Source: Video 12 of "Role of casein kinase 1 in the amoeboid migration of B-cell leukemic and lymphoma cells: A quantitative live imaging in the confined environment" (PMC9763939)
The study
The authors confine human B-cell leukemia and lymphoma cells between a dish and an agarose gel, film them, track their nuclei, and test how inhibitors of the kinases CK1 and ROCK, and other stimuli, act on migration.

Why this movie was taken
It is the ROCK inhibitor condition for MEC-1, a chronic lymphocytic leukemia line, treated with 10 µM Y27632 for 30 min; companion movies show DMSO control and a CK1 inhibitor. No chemokine is listed for this movie. Single panel: transmitted light in grey, nuclei stained with Hoechst 33342 in blue. Widefield, one frame per 10 s, 120 frames; the clock runs from 00:00 to 19:50 (min:s, although labelled "s"). Scale bar 50 µm.

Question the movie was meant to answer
How do confined MEC-1 cells look and move when ROCK is inhibited?

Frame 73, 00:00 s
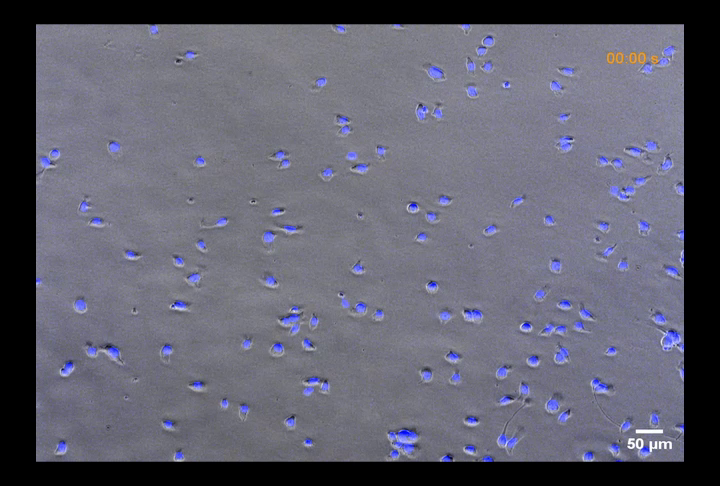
These are MEC-1 cells, a human chronic lymphocytic leukemia B-cell line, confined between a dish and an agarose gel. Squeezed B cells can migrate in an amoeboid way: actin polymerization or blebbing pushes the front forward, while actomyosin contraction squeezes the cell body and pulls in the rear, or uropod. ROCK, acting downstream of RhoA, sustains that contraction by inhibiting myosin phosphatase and keeping myosin light chains phosphorylated; through LIM kinase it also stabilizes actin filaments. Y27632 has already been applied for 30 min, so the movie tests which parts of this cycle still work when ROCK is blocked. Hoechst marks each nucleus, a tracer of cell position.

Many cells are already polarized, with a nucleus in a tapered or teardrop-shaped body and a short projection at one end, while others remain round or sit in small clusters. Most strikingly, a few cells carry thin, curved processes, two of them roughly 100 µm long, one spanning the gap between separate cell bodies. These are probably tails that stayed attached while the body moved on, as expected if rear contraction is weak, but they could also be protrusions or tethers between cells. One frame cannot show which end leads, or whether these cells move.

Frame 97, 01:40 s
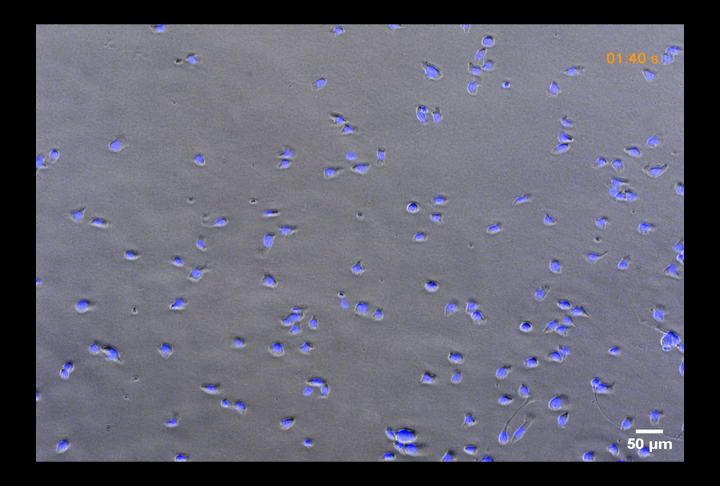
A subset of these cells still crawls with ROCK blocked, so front protrusion and enough traction or residual contractility persist. The fastest, a cell on the right, glides about 43 µm in 100 s, near 26 µm/min, until it reaches a trio of neighbours; the next fastest cover 20–29 µm, roughly 12–17 µm/min. Half of all nuclei shift less than about 5 µm, including rounded cells and many polarized ones. Headings differ between neighbours, which argues against drift or a shared directional cue. Actin-driven protrusion probably powers this, with other kinases perhaps keeping some myosin active, but the frames show neither.

One cell in the right half answers which end leads: its nucleus-containing body moves left while a thin tail trails behind. This supports the slow-rear-release reading for short tails. The two longest processes persist, and their end bodies move little, so their origin remains unresolved. A third process, about 70 µm long on the large group at the right edge, is slowly drawing in and loses about 10 µm. Other cells reshape more than they travel: one near the right edge swings from upright to sideways, and a touching pair pivots and partly separates.

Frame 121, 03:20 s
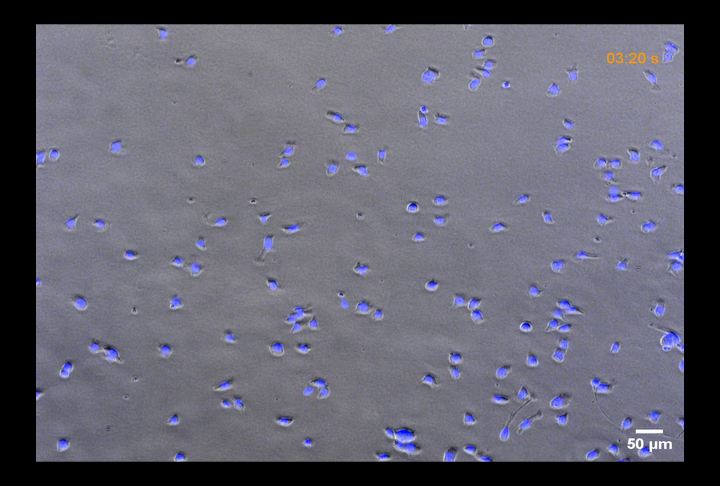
ROCK-inhibited cells keep crawling, with the fastest nuclei now covering 20–26 µm in 100 s. The fastest cell of the previous interval roughly halves its pace, to about 21 µm, as it squeezes past a trio of neighbours, so crowding probably slows it. The tailed cell in the right half carries on leftward by about 20 µm. Its tail first lags and stretches, then its tip also moves forward by about two thirds as much, so this rear is slow to follow but not permanently stuck. Residual myosin activity or elastic membrane tension could pull it in; the frames cannot separate these.

Not every thin extension is a tail. Beside the long process with a bulbous tip, an elongated cell shifts its nucleus roughly 20 µm toward its drawn-out end, consistent with a leading protrusion that the body follows. Both roughly 100 µm processes keep their length. The process on the right-edge group goes on shortening steadily, to about 45 µm, so a long extension can be withdrawn with ROCK blocked.

Elsewhere, one cell crawls up to a neighbouring pair, while others turn or shorten nearly in place, so shape remodelling does not always yield travel. The round cells remain still.

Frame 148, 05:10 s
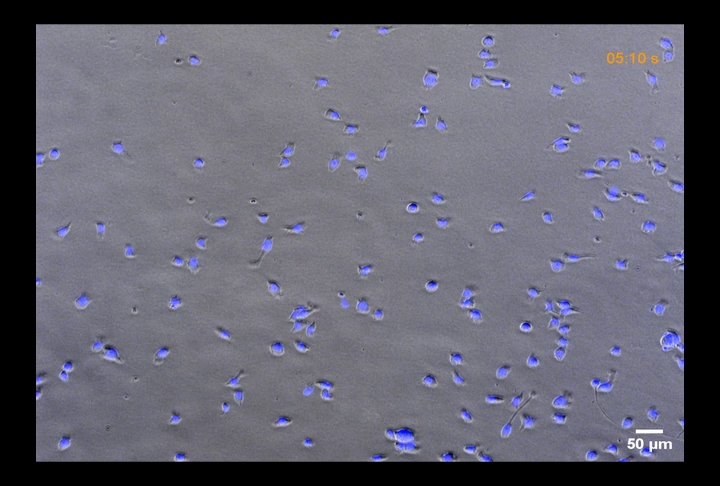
ROCK-inhibited MEC-1 cells can withdraw a long process completely. The large cell group at the right edge finishes pulling in its projection, from about 45 µm at 03:20 to a stub by about 04:30 and nothing by 05:10, leaving no tether behind. Its tip glides inward steadily rather than snapping back, which suggests slow retraction by residual myosin activity, membrane tension or actin disassembly rather than a sudden detachment. Rear release therefore seems variable rather than abolished: the cell travelling left still trails its tail, advancing another 15–20 µm.

Locomotion has not run down. The fast upper-right cell leaves its neighbours and covers about 37 µm, back up to 20 µm/min though below its opening pace, elongating along its path as it speeds up. Another cell crawls about 20 µm around a touching pair.

Protrusion also continues: in the touching pair at the upper end of one long process, a cell grows a new projection on the opposite side, probably by actin assembly. The other long process changes from curved to nearly straight, while its bulbous tip and its cell body each move about 10 µm the same way. The tip leads, so this process looks more like a leading protrusion than a tail. Round cells remain still.

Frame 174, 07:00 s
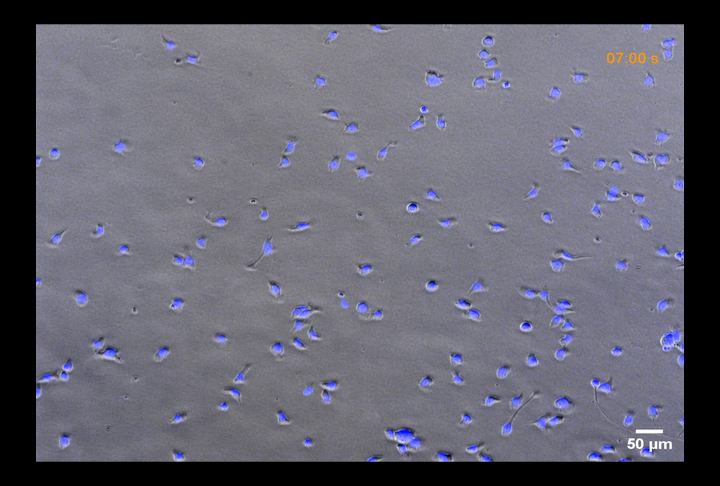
ROCK-inhibited cells are still reaching high speeds, and new tails now form in view. One upper-right cell, probably the fast one noted before, crawls about 44 µm at a steady pace, near 24 µm/min, with a thin rear trailing behind. Such steady progress suggests continuous protrusion rather than a stretch-and-snap cycle.

A cell leaving the right-hand cluster moves about 20 µm and draws out a thin strand back towards its former neighbours. This directly supports the reading that a rear held by substrate or cell adhesion stretches when contraction is weak, though the frames do not identify the attachment. The left-moving tailed cell slows to roughly 12 µm while its tail tip hardly moves, so its rear may be restraining it; contact with the neighbour ahead could also slow it.

The recent projection above one long process has mostly shortened, so protrusions remain reversible. Both roughly 100 µm processes persist, and the round cells remain still.

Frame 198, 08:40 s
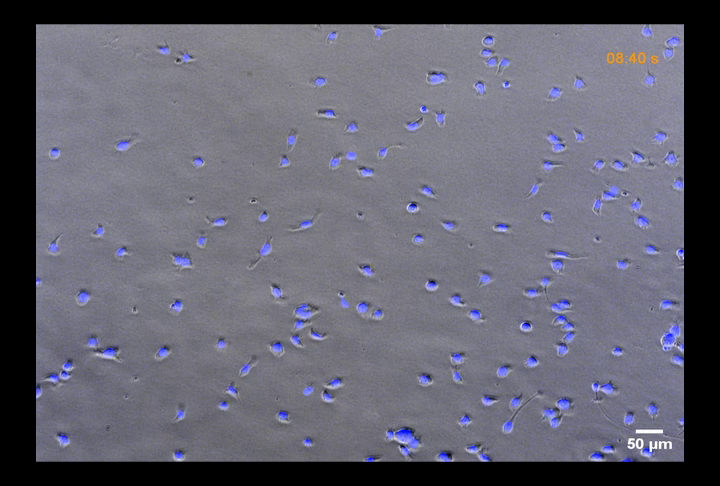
ROCK-inhibited MEC-1 cells can pull in a trailing rear while still crawling. One upper-right cell advances about 35 µm, near 21 µm/min, and turns onto a new heading. Its tail swings into line and shortens. Rear release here keeps pace with the front, probably through residual myosin activity, membrane tension or peeling of adhesions.

The cell leaving the right-hand cluster goes another 25 µm or so and still draws a strand behind it. The tailed cell beside its neighbour slows again, to roughly 10 µm, so restraint by its rear or by contact remains plausible.

Protrusion and body movement also come apart. Several cells in the left and upper-middle areas extend or lengthen thin processes of about 30 µm while their nuclei shift by less than 10 µm. These cannot be tails left by an advancing body; they are probably actin-driven extensions that the cell body has not followed. Both long processes persist at close to their full length; the one rooted at the touching pair is only fainter.

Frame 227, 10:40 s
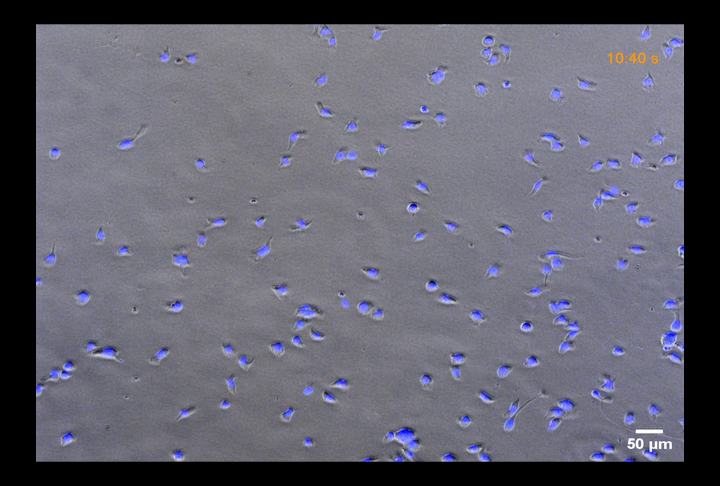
ROCK-inhibited MEC-1 cells can still withdraw long processes, including when the cell body stays put. In the upper middle and left of centre, three cells lose or shorten extensions of about 30 µm with little nuclear movement, so these were probably exploratory protrusions that failed to pull the body forward. Local actin disassembly, membrane tension or residual myosin activity could withdraw them. Another cell, further left, instead lengthens its process to about 45 µm while its nucleus stays nearly still.

The cell that left the right-hand cluster now frees its trailing strand, at about 09:00: the tip moves farther than the nucleus, which advances roughly 25 µm, and the tail shortens. Rear attachment therefore delayed release without preventing it, and without slowing the nucleus. The fast upper-right cell covers about 40 µm, still near 20 µm/min.

The touching pair at the upper end of one long process comes apart, and the cell bearing the process shifts about 14 µm down along it. At the bulb-tipped process, a neighbour moves about 15 µm and settles against its cell body. Both long processes persist, and the round cells remain still.

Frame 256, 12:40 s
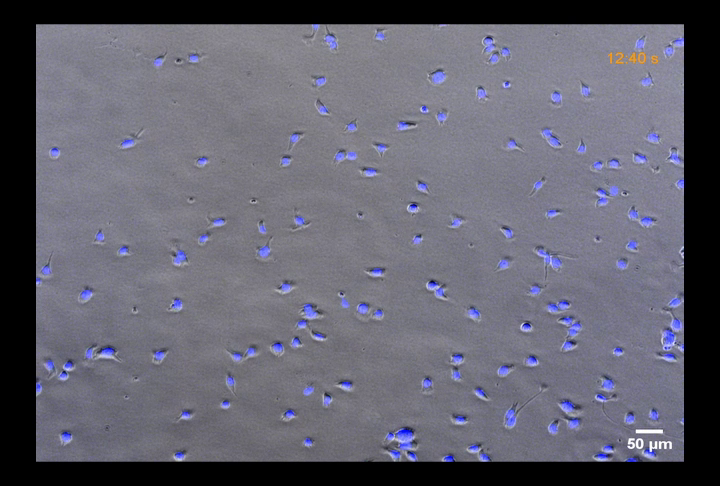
A ROCK-inhibited cell can stretch its tail while its nucleus keeps a steady pace. The cell that freed itself from the right-hand cluster, still moving away from it, climbs another 20 µm or so past a bystander. Its tail tip lingers beside that bystander until about 12:00, so the tail lengthens from roughly 20 to 40 µm. One end stayed held for a time, though whether by adhesion to the dish or to the other cell is unclear.

The tailed cell moves left again by nearly 20 µm, past the neighbour it had met, and its tail tip follows by only about 10 µm. The earlier slowing was therefore reversible, but the tail keeps lengthening.

Both long processes keep their length. The cell bearing the one that once began at a touching pair creeps about 13 µm on, leaving the thin process behind it.

One upper-right cell covers about 40 µm, so speed has not declined. A lower-right cell crawls out of its group by nearly 40 µm, at 19 µm/min, showing that contacts remain breakable and that more than one cell can reach high speed.

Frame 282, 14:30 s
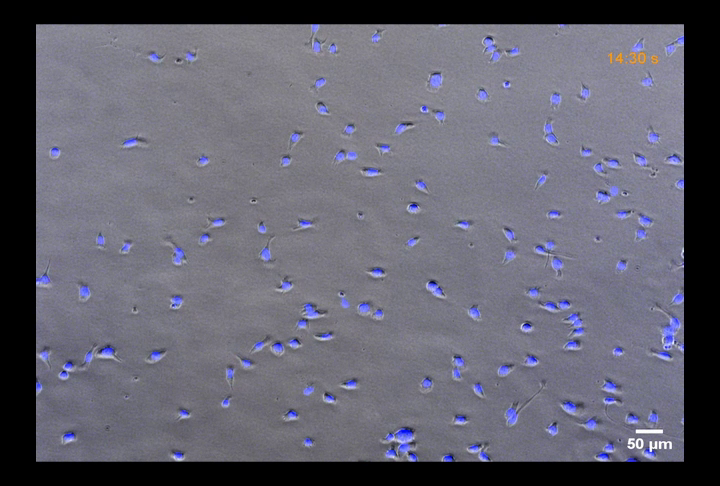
ROCK-inhibited MEC-1 cells can also keep front and rear in step. The cell that had stretched its tail past a bystander advances another 28 µm, crossing over the tailed cell, while its tail tip glides about as far. The tail therefore stays near 40 µm long, with its tip sliding steadily rather than snapping free. Membrane tension, residual myosin activity or gradual peeling of adhesions could pull it along.

The nearby tailed cell stalls again with both nucleus and tail tip nearly fixed, so stop-and-go movement is its pattern. An upper-right cell instead trails a short tail while covering over 30 µm, near 18 µm/min, and a lower-right cell keeps up a similar pace, so migration continues.

Protrusion still outruns the body: a cell at the right-edge group extends a process roughly 25 µm further with its nucleus in place, probably by actin assembly. At the top edge, another nearly fixed cell carries a forked process of about 30 µm that pushes out beside a cell crawling past it.

Both long processes persist; the cell body bearing one of them shifts about 15 µm. Round cells remain still.

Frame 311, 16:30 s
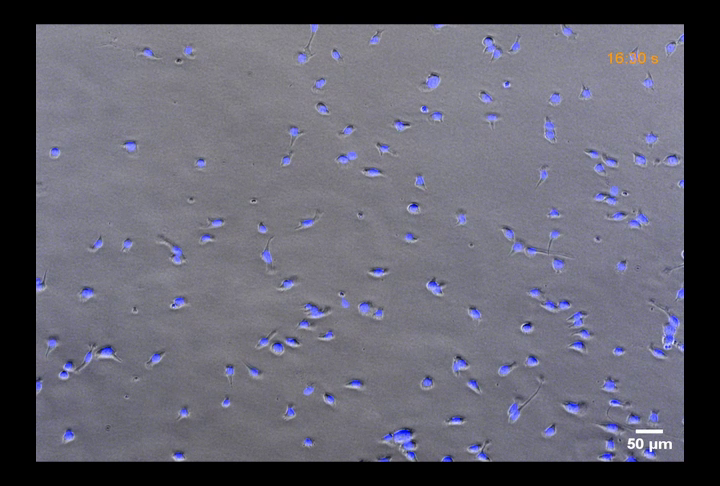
ROCK-inhibited cells pull out some rears faster than they release them. The tailed cell, stalled at 14:30, creeps left another 15 µm or so while its tail tip barely moves, so the tail stretches to nearly 80 µm before the cell meets another coming toward it. The front still pushes while detachment lags, as expected if rear contraction is weak. The cell climbing just above behaves differently: its nucleus and tail tip both advance about 25 µm, and the tail slides up across its neighbour's tail.

Locomotion has not run down. The upper-right cell turns sharply and covers nearly 50 µm, about 24 µm/min. The lower-right cell elongates and crawls 40 µm beneath one of the long processes, hiding part of it.

Cell contacts also form: two neighbours left of the bulb-tipped process draw into a compact doublet by about 15:30. At the top edge, a crawling cell moves about 35 µm, and by 16:30 the forked process of its nearly fixed neighbour touches its rear. The bulb-tipped process keeps its length as tip and body both shift about 10 µm. Round cells remain still.

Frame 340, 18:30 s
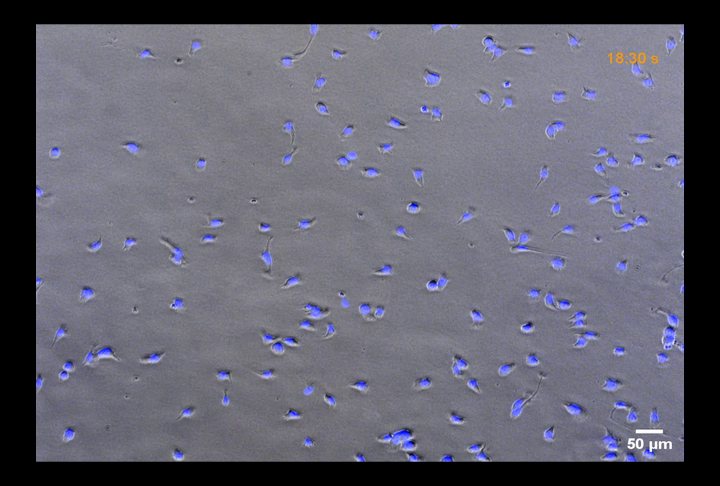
Neighbouring ROCK-inhibited cells differ in rear release. The cell climbing away from the tailed cell slides its tail clear of that cell's tail by about 17:30, then turns and crawls off. Its nucleus covers about 27 µm and its tail tip slightly more, so rear and front stay coupled. The tailed cell, by contrast, pushes another 20 µm under its neighbour while its tip moves about half as far, stretching the tail to roughly 85 µm. Contact with another cell therefore does not by itself stop the front, and weak rear detachment remains the likelier brake.

At the top edge, one cell crawls about 30 µm away while the process from its nearly fixed partner stays with its rear and lengthens to about 60 µm. The partner had pushed this process out before they touched, so it may be towed by adhesion to the moving cell, or may be growing after it.

With the covering cell gone, the long process from the former pair is seen again, folded into a hairpin: the cell has moved on, but the bend stays put. The dish probably grips it there.

An upper-right cell passes close beside another without sticking, covering about 44 µm at 22 µm/min with a short tail. Round cells remain still.

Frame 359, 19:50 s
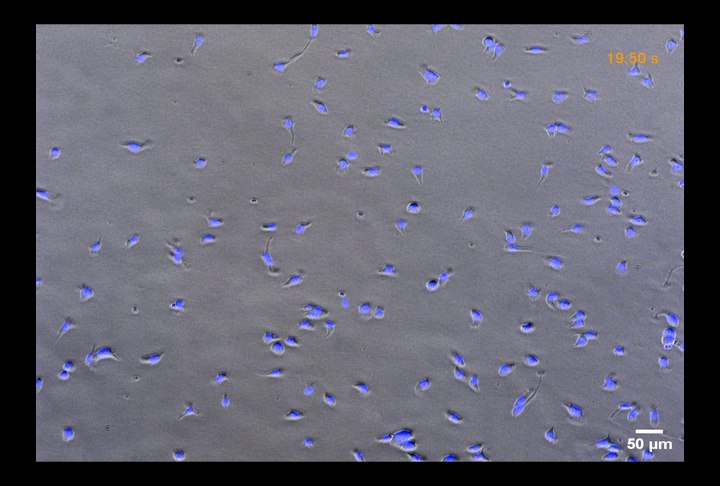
At the end of the movie, ROCK-inhibited MEC-1 cells still crawl, and protrusion and rear release remain poorly matched. One upper-right cell covers about 27 µm, near 20 µm/min, and one in the lower left about 16 µm with a tail behind it. At the top edge, a cell pulls another 17 µm from its nearly fixed partner, and the strand between them lengthens further. The tailed cell advances about 17 µm while its tail tip moves less than half as far, so the tail reaches roughly 95 µm.

Release can still be quick: in the right-hand group, a cell pulls in a short thin process of about 15 µm by 19:00. In the left half, a stationary cell withdraws much of a roughly 40 µm process, another failed protrusion.

Across 20 min, speed does not decline, so ROCK is probably not essential for propulsion in the mobile subset. Against the companion DMSO movie, the fastest cells match, near 25 µm/min, but the typical cell is slower: the median over two-minute steps is about 2.3 µm/min here and 4.5 in DMSO. In DMSO the thin processes I found reach only about 40 µm, which fits a role for ROCK in rear release. Each condition is one field, and this one is more crowded. In human monocytes too, the same drug lengthens trailing ends without lowering mean speed on a flat surface [PMC4848558].

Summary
Confined B cells crawl by extending a front, moving the nucleus forward and releasing the rear; ROCK normally supports rear contraction through myosin. In these Y27632-treated MEC-1 cells, a subset kept crawling from 00:00 to 19:50 with no decline. The fastest, one upper-right cell, held about 18–26 µm/min except while crossing neighbours early on, while most cells moved only 2–3 µm/min and about a quarter stayed within 8 µm of one spot. The front kept working, but rear release was uneven. One cell in the right half stopped and started leftward, its tail growing to about 95 µm by 19:50. Another left a cluster at a steady 13 µm/min; its tail stretched, came free at about 09:00, lingered again near 12:00, then glided along behind it. Stationary cells extended and withdrew processes of about 30 µm without following them (08:40–10:40), and a 70 µm process drew in steadily from 00:00 to about 04:30. Both roughly 100 µm processes lasted to the end. Residual myosin activity, membrane tension or adhesion failure probably allowed release; none was measured.

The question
The movie answers partly. It clearly describes the treated cells: many are tapered, some carry thin tails, strands or processes of 30–100 µm, and others are round and still. Migration is mixed: fast steady crawling, stop-and-go movement, and reshaping without travel. Compared with the companion DMSO movie, the fastest cells are equally fast (about 25 µm/min), but the typical cell is about half as fast (median 2.3 against 4.5 µm/min over two-minute steps). DMSO cells carry mostly short projections, with thin processes up to about 40 µm, and some round cells stay still there too. This fits ROCK aiding rear release more than propulsion, as in human monocytes, where the drug lengthened trailing ends but not by slowing cells on a flat surface [PMC4848558]. It is not proof: each condition is one field, the treated field holds over three times as many cells, the image contrast differs, and long processes are already present at the first frame.

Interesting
First, the two longest processes are different things. One has a bulbous tip that moves about 60 µm over the movie, and its cell body follows by about 70 µm in the same direction, so it is probably a long leading protrusion rather than a stuck tail. The other stays put while its cell crawls about 70 µm away, until it is folded into a hairpin with a fixed bend (18:30), as if glued to the dish along its length. Fairly sure of the movements; label actin and membrane to test the identities.

Second, a strand between two cells need not be a tail. At the top edge, a nearly fixed cell pushed out a forked process before a crawling neighbour touched it (11:40–16:30); the process then stayed with the neighbour's rear and lengthened as it left. Towing by adhesion and active growth both fit; membrane dyes in two colours and adhesion-blocking antibodies would separate them.

Third, motility is divided: some cells cover 40 µm in two minutes while about a quarter hardly move in 20 min. They could differ in activation, confinement or viability. The difference is clear, its cause unknown; test with a death dye, gel-height measurement and later relocation of the same cells.

